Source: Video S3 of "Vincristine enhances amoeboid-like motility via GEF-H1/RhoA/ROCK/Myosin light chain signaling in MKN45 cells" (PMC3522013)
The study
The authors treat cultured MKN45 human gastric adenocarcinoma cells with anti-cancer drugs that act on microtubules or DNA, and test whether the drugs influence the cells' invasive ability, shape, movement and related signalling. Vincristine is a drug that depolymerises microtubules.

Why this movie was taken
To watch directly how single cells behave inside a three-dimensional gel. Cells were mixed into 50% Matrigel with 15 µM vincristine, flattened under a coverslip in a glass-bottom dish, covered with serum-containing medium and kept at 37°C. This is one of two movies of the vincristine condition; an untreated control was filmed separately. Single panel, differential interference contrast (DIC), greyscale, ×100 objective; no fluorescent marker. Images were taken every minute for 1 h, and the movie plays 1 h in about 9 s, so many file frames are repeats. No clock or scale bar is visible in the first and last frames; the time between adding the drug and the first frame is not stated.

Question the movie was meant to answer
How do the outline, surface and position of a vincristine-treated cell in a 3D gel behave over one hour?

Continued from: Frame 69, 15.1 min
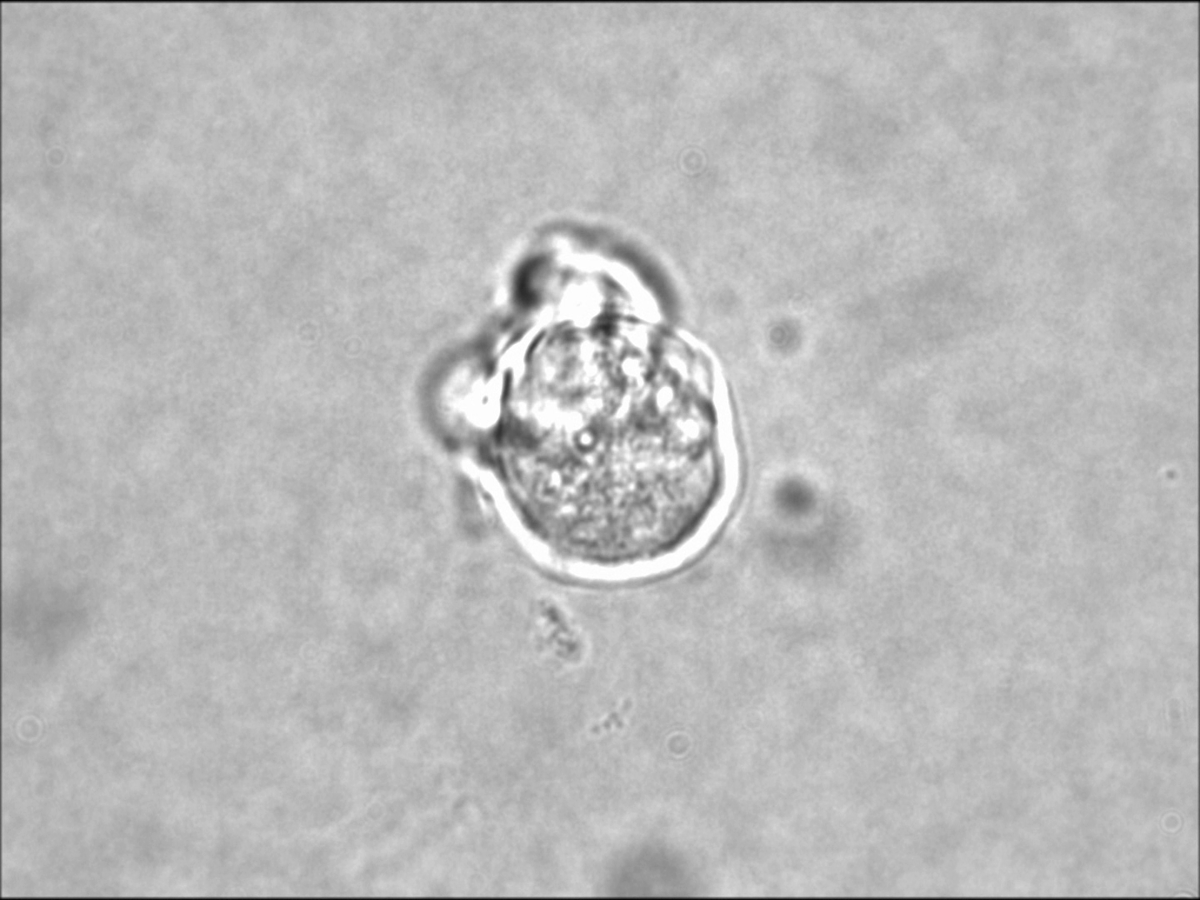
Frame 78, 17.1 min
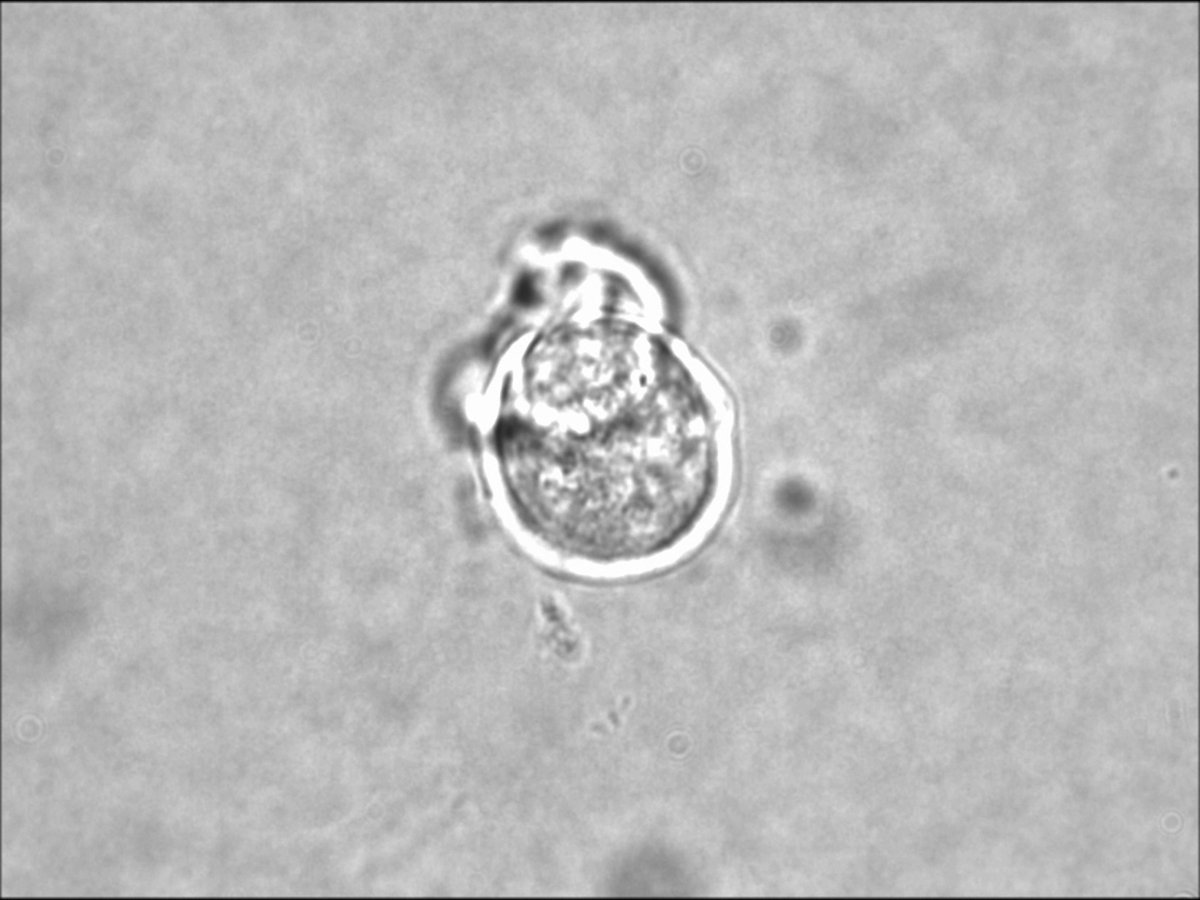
The cell is drawing its two flank blebs back together, as it had inflated them together, and its body is rounding up. The low cap on one flank lost its granule-poor rim by about 16 min and merged into a smooth contour. The out-of-focus bulge on the other flank shrank more gradually over two minutes, and the notch below it opened into a fuller curve. This fits local cortex rebuilding and contraction by actin and myosin, with returning cytosol perhaps helping to round the body, although focus change could exaggerate the shrinkage. By 17 min a slight angular swelling marks the flank that had just smoothed, possibly a new weak spot.

The cluster's outer lobe remains broad while the flank blebs recede, so this end again holds the longest-lived protrusion. Inside, a small ring-like vesicle left view and refractile bodies regrouped, showing that contents still move without a clear direction. The far margin stays in place, so the cell is again not travelling.

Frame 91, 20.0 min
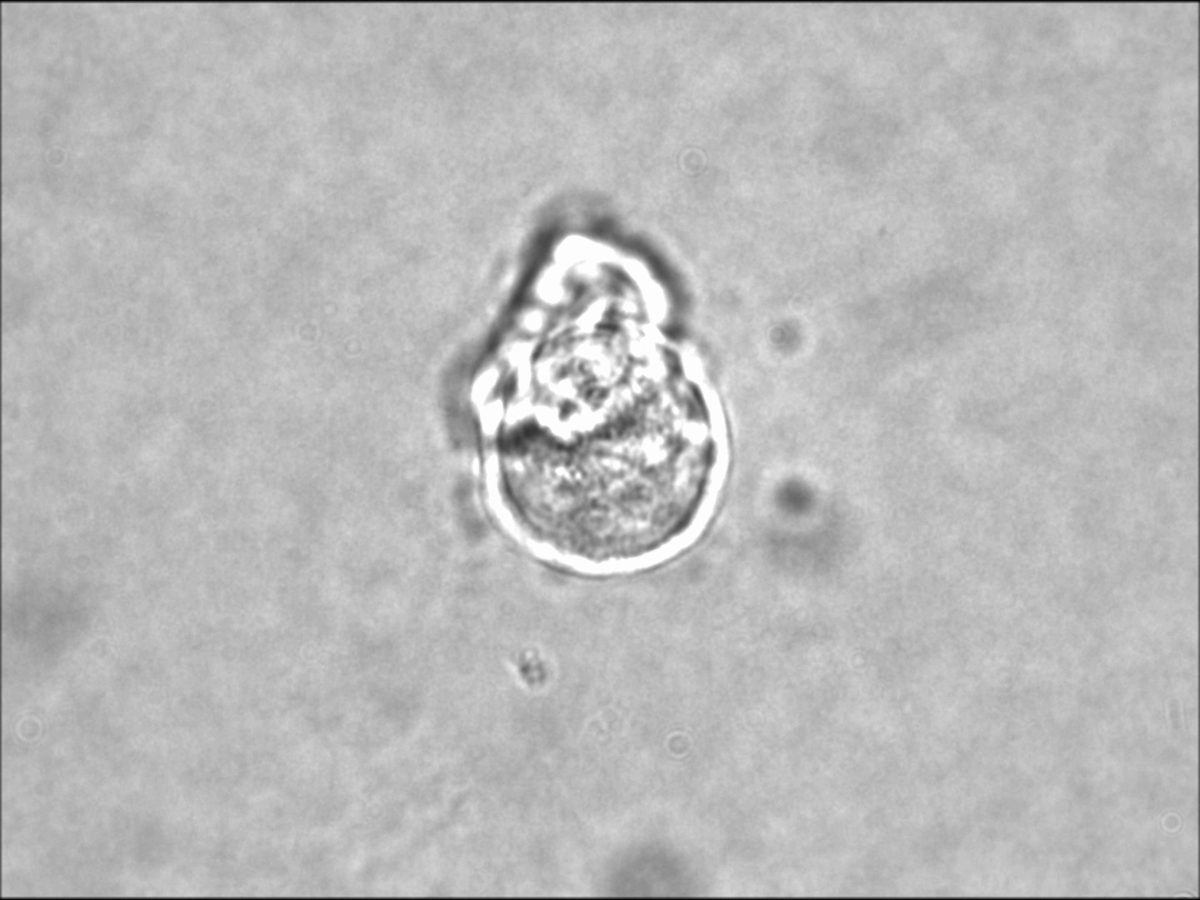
The cell briefly pushed out the angular spot on its flank, then drew it in, and its blebbing end has become a blunt cone. By 18 min the spot was a low, rounded bulge, so it was indeed a yielding site; a minute later the flank had flattened and the body looked slightly narrower. This again fits a rebuilt cortex contracting on a local failure.

On the other flank, the out-of-focus bulge flattened and the gap between it and the cluster filled in, giving a nearly straight slope to the tip. Cytosol squeezed from the body may be feeding this end, although focus change also alters the outline. A rounded, granule-filled region beneath the cluster is now better defined, edged by refractile bodies; it could be a lobe overlying the body or the nuclear area.

The far margin moved in only slightly, so the cell has polarised in shape without clear travel. The fragment beyond it now shifted away from the cell, which favours loose drift over gel strain.

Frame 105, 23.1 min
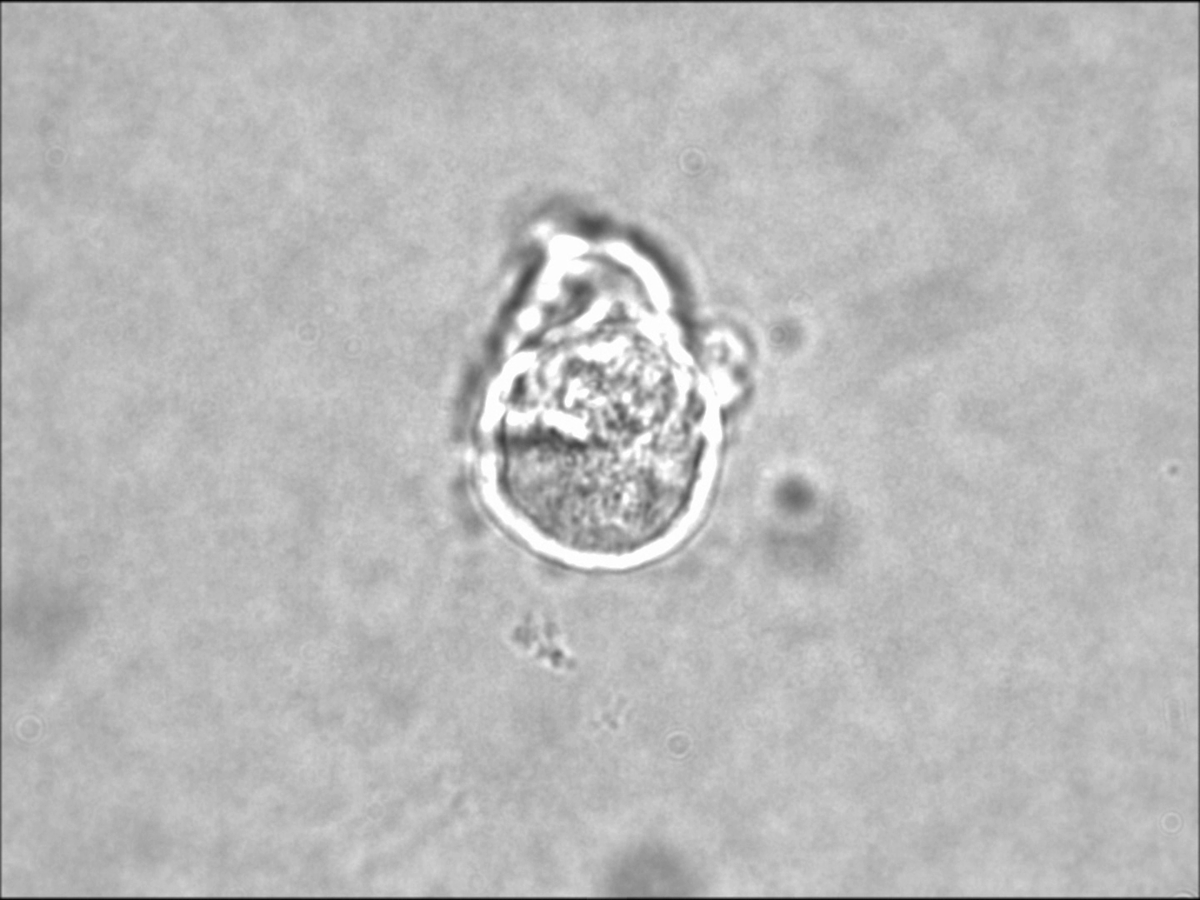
The cell has opened a new bleb on the flank opposite its straight slope, near the base of the cone, after about a minute of near stillness. By 22 min a small, clear sphere stood on a narrow base there, having risen within one frame interval, which fits cytosol escaping through a small gap in the cortex. A minute later several small lobes occupied the site and extended farther along the margin. Neighbouring membrane probably detached next, or the first bleb folded as new cortex contracted beneath it. The narrow base suggests that the surrounding cortex still held firm.

Meanwhile the angular shoulder on the other flank smoothed into the body, and a small lobe formed at the cone's tip by 23 min. The granule-filled region beneath the cluster broadened and lost its sharp edge as refractile bodies regrouped, making a fixed nuclear boundary less likely, although focus change contributes.

The far margin barely moved, so these new protrusions still give no clear travel.

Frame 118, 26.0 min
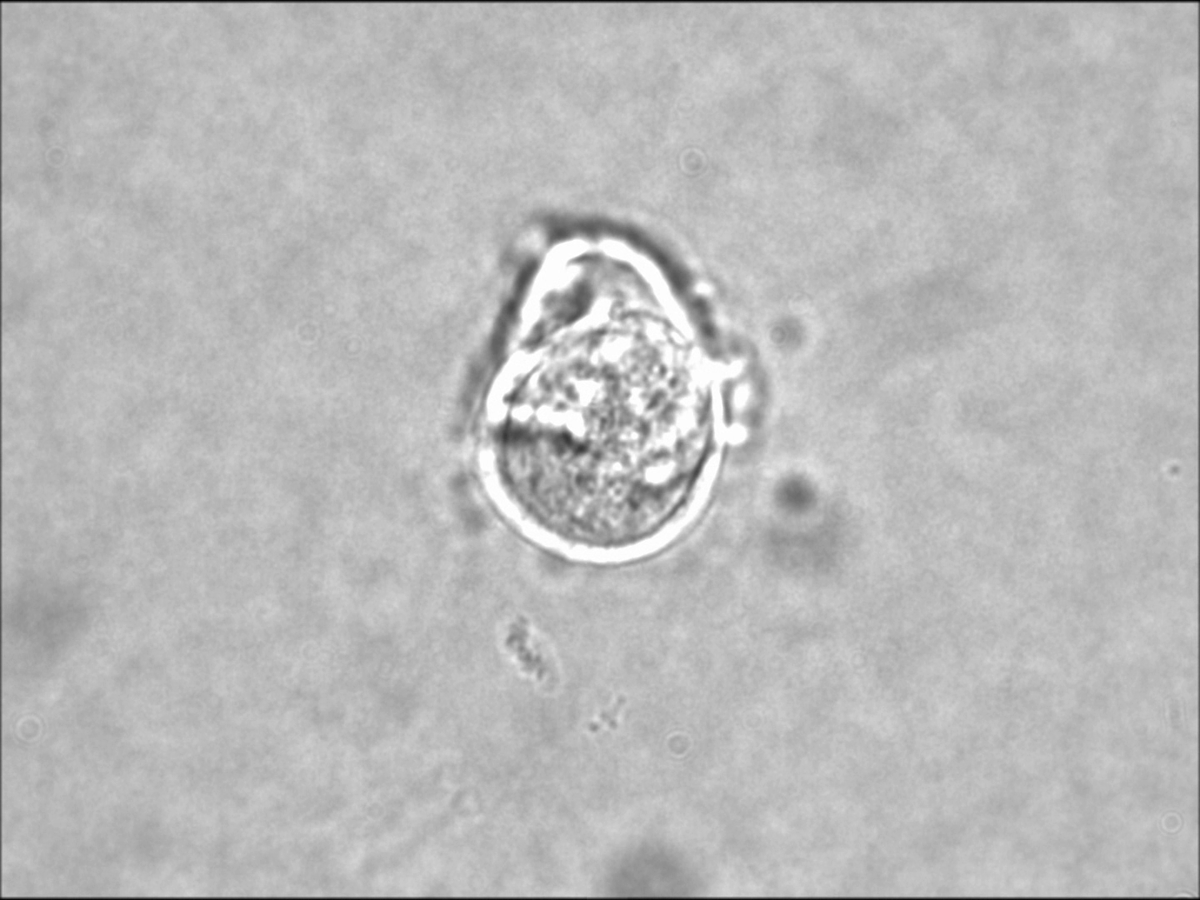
The cell has retracted the flank lobes near the base of the cone and then blebbed again over a longer stretch of the same margin. By 24 min only a faint remnant was left, so this retraction took about a minute, faster than the two-minute cycle seen earlier, although part of a lobe may have left focus. A minute later, small separate lobes stood at the old site and farther toward the rounded end. By 26 min a shallow, clear bulge linked them, with the body's edge still visible as a sharp line at its base. Membrane between neighbouring gaps probably peeled away and joined them, while the old cortex beneath kept granules out. This recurrence strengthens the case for a lastingly weak patch of cortex.

The small lobe at the cone's tip faded, leaving a smoother, rounded cone. Granules and refractile bodies spread farther toward the rounded end, again arguing against a fixed nuclear boundary. The far margin moved in only slightly, so the cell still blebs without clear travel.

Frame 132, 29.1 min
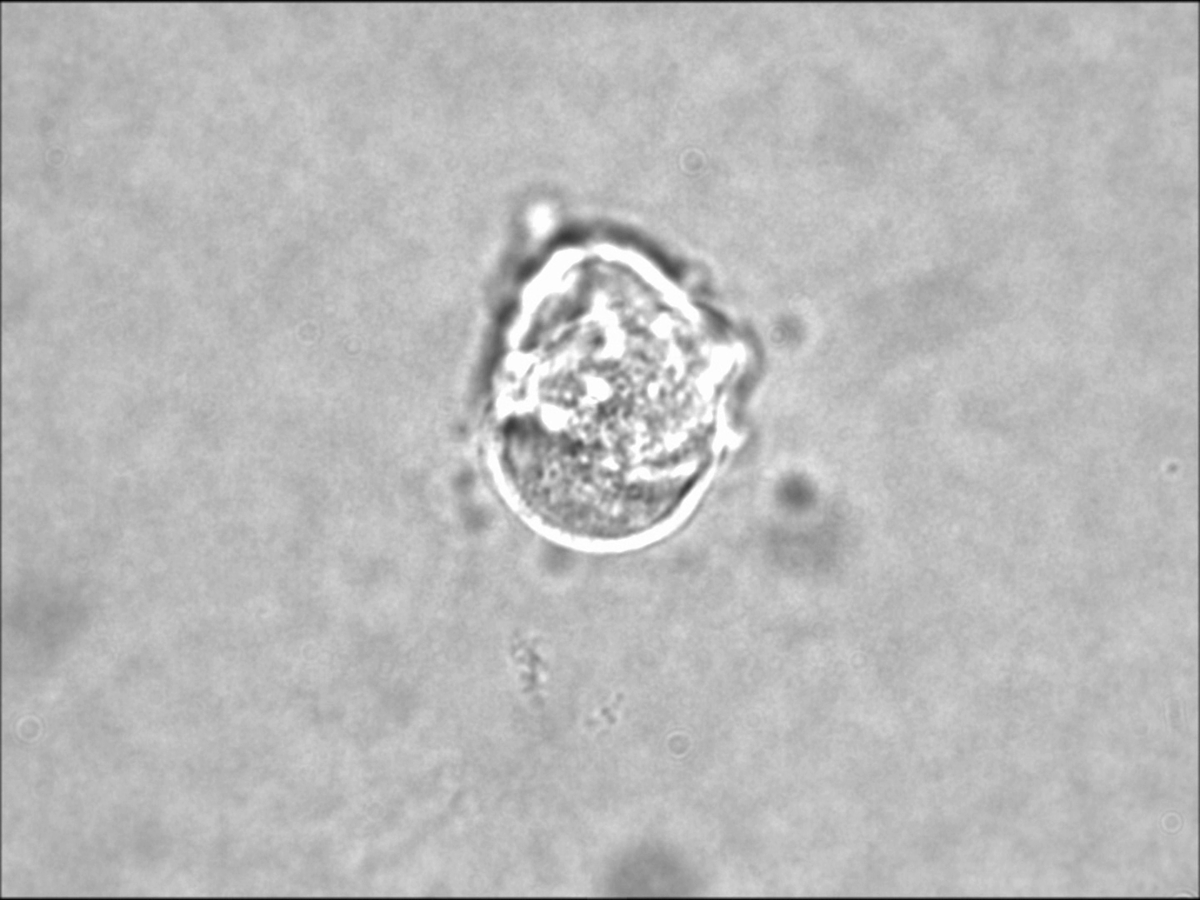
The cell has retracted the linked flank bleb and opened another on the same margin, closer to the cone. By 27 min the old bulge was only a low remnant. A minute later a clear, thin-walled bleb stood just above it, with the body's edge continuous across its base, so cytosol had again lifted membrane off cortex that kept granules out. By 29 min this bleb was a low, angular lobe with refractile material up to its edge, as expected if new cortex contracted and the body contour closed in behind. The weak zone thus spans a stretch of margin instead of one fixed gap.

A small refractile bead now sits off the cone's tip on a faint stalk and has lasted two minutes. It could be a narrow-necked bleb or attached debris.

The cone has become shorter and broader as granules spread into it, so its polarised shape is partly reversing. The rounded end moved in again and now lies about a sixth of a cell diameter inside its starting line, while nearby gel particles have drifted the same way by only a fifth to a third as much. This end is therefore withdrawing slowly, though filling of the cone could account for much of it.

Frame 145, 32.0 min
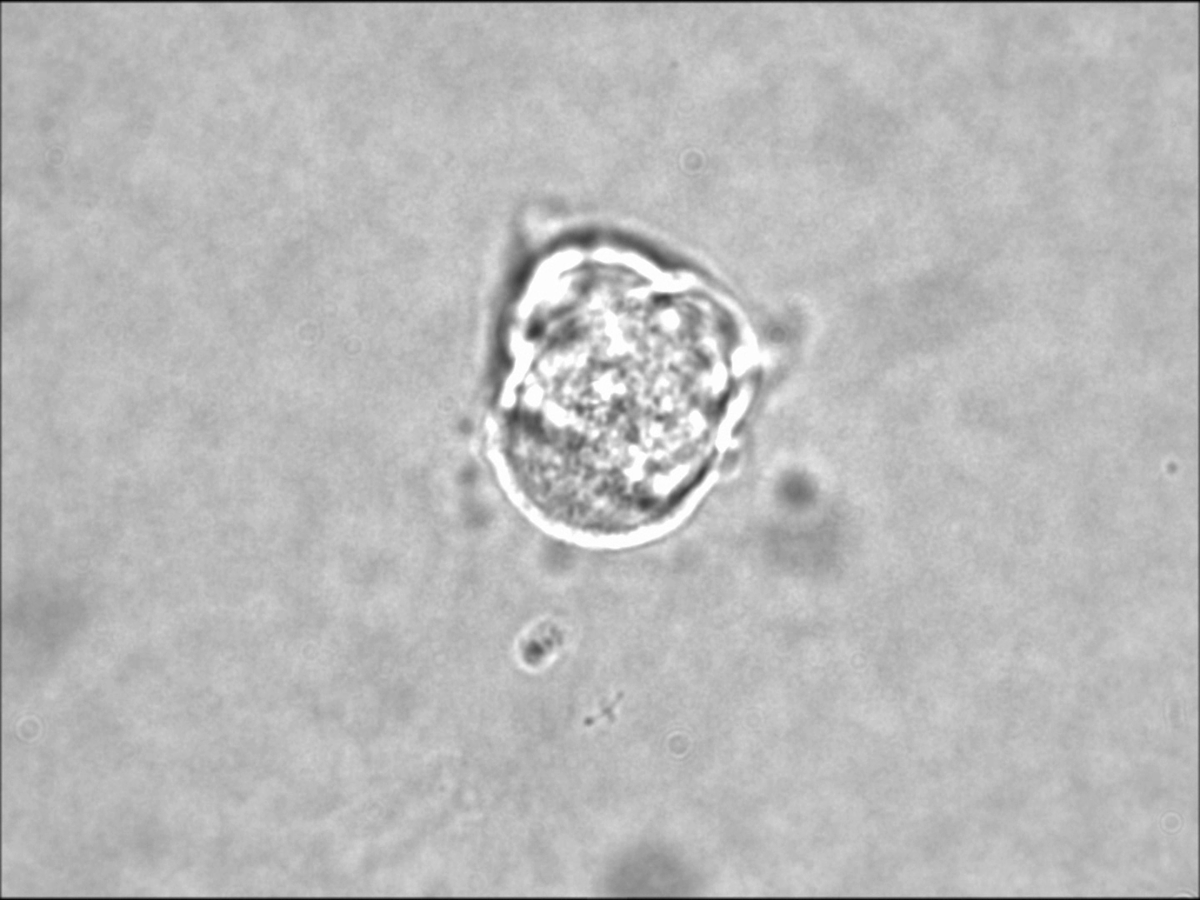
The cell took back its low flank lobe, blebbed at the same stretch of margin, then pushed that whole flank outward as a broad shoulder. By 30 min the margin had nearly flattened, leaving a small bead just outside it. A minute later two thin-walled lobes stood there side by side, with the body's edge still visible beneath them. By 32 min they had given way to one wide, angular bulge with granules and refractile bodies inside. Unlike the earlier clear blebs, this bulge admitted organelles within about a minute, so the old cortex beneath it probably broke down or was carried outward, though body cytoplasm rising into focus could look similar.

The bead at the cone's tip faded by 32 min, so it was either reabsorbed or left focus; its nature stays unresolved. The cone is now skewed toward the active flank. The rounded end moved in only slightly, so change of shape dominates these three minutes, on top of the slow withdrawal of that end already under way.

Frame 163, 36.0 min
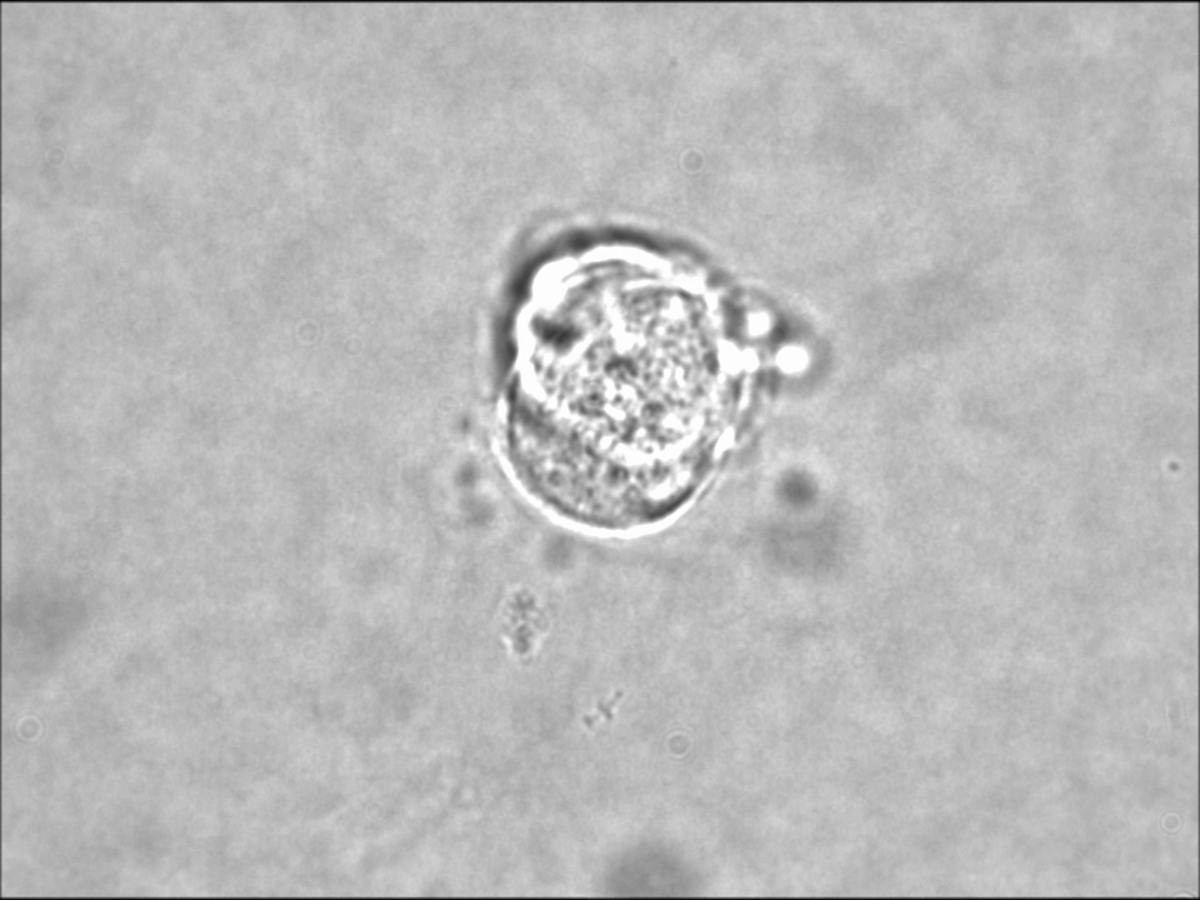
The cell has drawn its broad shoulder back and now pushes out narrow-based, rounded blebs from the same flank. By 33 min the granule-filled body edge had pulled inward, leaving small lobes outside it. A minute later a strongly refractile lobe bulged there beside a wider, granular one. By 36 min two bead-like blebs stood side by side, while the wider lobe had shrunk to a thin rim. Contraction of the shoulder probably squeezed cytosol through small gaps in the cortex. Their bright centres fit spherical, organelle-poor blebs acting as lenses, partly out of focus, so their true size is uncertain.

The opposite flank also briefly bulged at 33 min and smoothed within a minute, so yielding is not confined to the weak side.

The body is now rounder, its cone largely lost as contents fill it. The rounded end has withdrawn by about a fifth of a cell diameter since the start, clearly more than nearby gel particles have drifted, so a slow displacement of the body toward the former cone is becoming likely. The loose fragment again moved toward the cell while turning, supporting drift.

